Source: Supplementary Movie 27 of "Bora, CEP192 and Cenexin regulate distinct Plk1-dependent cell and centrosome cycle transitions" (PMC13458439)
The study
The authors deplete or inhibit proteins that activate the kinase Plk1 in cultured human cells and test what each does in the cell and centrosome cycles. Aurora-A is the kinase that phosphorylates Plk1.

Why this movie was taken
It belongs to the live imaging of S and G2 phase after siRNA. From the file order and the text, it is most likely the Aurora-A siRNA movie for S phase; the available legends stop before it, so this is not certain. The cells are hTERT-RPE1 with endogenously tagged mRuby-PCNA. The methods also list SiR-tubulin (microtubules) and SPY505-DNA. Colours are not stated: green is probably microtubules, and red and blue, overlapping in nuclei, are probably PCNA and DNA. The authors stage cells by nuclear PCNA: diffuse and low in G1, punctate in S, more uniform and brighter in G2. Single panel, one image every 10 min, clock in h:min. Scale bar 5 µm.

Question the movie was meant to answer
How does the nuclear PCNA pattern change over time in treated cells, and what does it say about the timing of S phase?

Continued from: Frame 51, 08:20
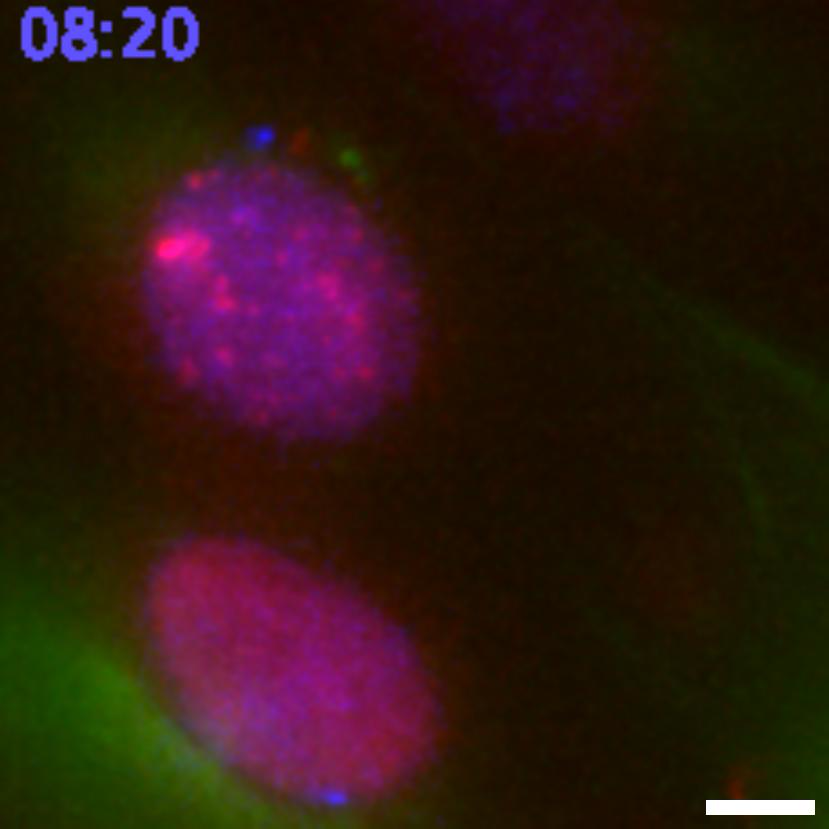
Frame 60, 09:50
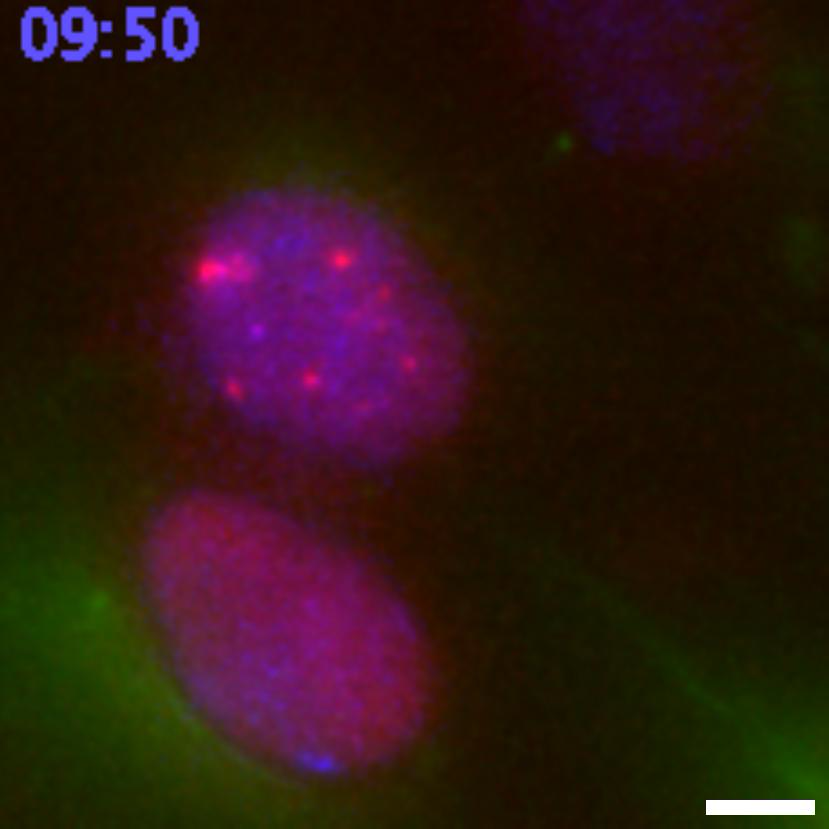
The upper cell is in the last part of S phase, as replication contracts from about twenty clear sites to about a dozen, only half of them strong. Scattered PCNA foci thin out after 09:00, most clearly on the side away from the large patch, so their forks have probably terminated and released their clamps. Two compact foci instead brighten by 09:50, suggesting that some late replicons are still loading PCNA. The patch stays intense until 09:40, then shrinks and dims unevenly at 09:50; part of that block may be finishing, but one frame could reflect focus. With discrete foci still present about eight hours after the rim foci appeared, S phase looks long for RPE1, though dye or light stress could also slow it: the cell in the study's siControl S phase movie, already with rim foci at its start, has finished within 4.5 hours.

The lower cell's PCNA remains smooth. Nearly ten hours without foci or mitosis fits a prolonged G2 or arrest better than G1, since its PCNA level still matches that of its replicating neighbour. The nuclei draw closer again as both cells move.

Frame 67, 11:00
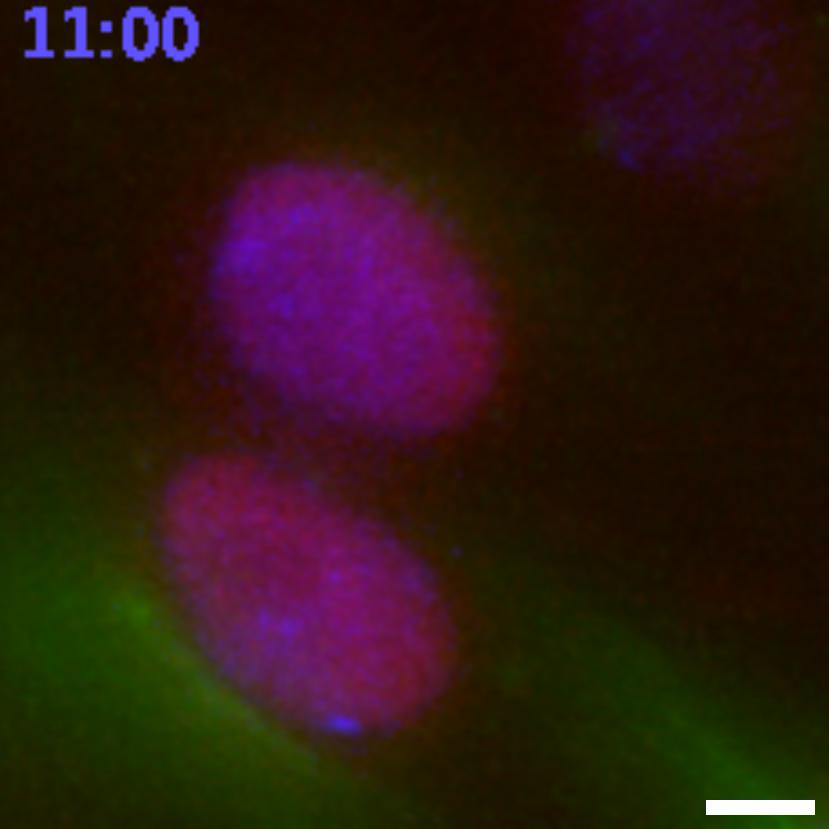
The upper cell completes S phase and enters G2: its last PCNA foci disappear between 10:20 and 10:40 and stay absent through 11:00, leaving smooth nuclear PCNA. The final forks have probably terminated and their clamps been unloaded into the free pool. The large patch empties first from its inner part, leaving only a rim point by 10:10, so its dimming at 09:50 was real. A DNA-dense area remains there, supporting late-copied heterochromatin. One formerly weak focus becomes the brightest at 10:20 while its stronger neighbour fades, so these last sites finish asynchronously.

The visible mid-to-late S portion lasted roughly 8.5 hours, and total S phase at least 10 if the initial mottling was early S. The large patch was loaded for over four hours, against about 2.5 for the comparable rim patch of the siControl cell, which points to a slow late S phase; one cell of each cannot establish it. If Aurora-A is depleted, the cell can still finish bulk replication.

The lower cell keeps smooth PCNA without mitotic entry. The upper nucleus, now in early G2, matches it in texture and almost in PCNA level, which strengthens G2 for the lower cell but does not exclude G1.

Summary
PCNA clamps DNA polymerases to the template: it loads where forks are active and is released when copying ends, so its nuclear pattern tracks replication. One RPE1 cell moves through most of S phase. Its PCNA is finely mottled at first, possibly early S. From 01:50–02:20 it gathers into small foci, many at the nuclear rim, as probable mid-S replication reaches peripheral heterochromatin. Larger interior sites take over from 04:00 and dominate by 05:00–05:30, marking late S. The last blocks finish at different times; one large patch stays loaded from about 05:50 until it shrinks at 09:50–10:10, and all clear foci are gone by 10:40, leaving smooth PCNA through 11:00, as expected in G2. The second cell keeps smooth PCNA, at least as strong as in the first, for 11 hours without replicating visibly or dividing, and a third has little PCNA and no foci, as in G1. Both main cells migrate. If Aurora-A is depleted, as is likely but not certain, bulk replication can still be completed, perhaps with residual kinase.

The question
The movie answers the question partly. It clearly shows one cell's PCNA passing from fine mottling (00:00) through rim foci (from 02:20) and large late foci (05:30, 06:50) to a smooth pattern (10:40–11:00). The order is normal and S phase ends without a block. From the first clear rim foci to the last focus takes about 8.5 hours; total S phase is at least 10 if the mottling was early S. Entry into S was not captured, so its full length is unknown. In the study's siControl S phase movie a cell that already has rim foci reaches smooth PCNA within 4.5 hours, but that recording may start later in mid S. A better-matched landmark, the large rim patch of late S, lasts about 2.5 hours there and over four here. Late S therefore looks slow in this cell. With one cell of each and an uncertain siRNA target, this is a hint and not a measurement.

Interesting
The replicating cell keeps one PCNA patch loaded for over four hours. It lies at a DNA-dense area that appears to be present before the patch loads and remains after it empties. This could be satellite heterochromatin or the inactive X, copied replicon by replicon; in mouse cells the inactive X is copied within a few hours (PMC10442229), so this patch is rather long for it unless replication is slow. I am fairly confident that it replicates late, but not of its identity. Satellite or XIST FISH after imaging, with EdU pulses, would test it.

The second cell neither shows foci nor enters mitosis in 11 hours. A long G2 would fit weak Plk1 activation: the siControl G2 cell divides about four hours after its last foci, while the cell in Movie 28, possibly the G2 partner of this movie, takes about 14. G1 or quiescence is less likely, because tagged PCNA of this type rises at S onset and is lost on cell cycle exit (PMC5464964), and this nucleus matches its neighbour once that enters G2. My confidence in G2 is moderate. Longer imaging, DNA content, cyclin B1 staining and a Plk1 activity sensor would separate these, alongside rescue with siRNA-resistant Aurora-A.

The same nucleus carries a DNA-dense, PCNA-poor spot at its edge that is still present at 11:00. It could be a micronucleus from an earlier division error or compact chromatin inside the nucleus. I am confident that it persists, but not which it is. Lamin staining with confocal sections, plus centromere and γH2AX staining, would tell.

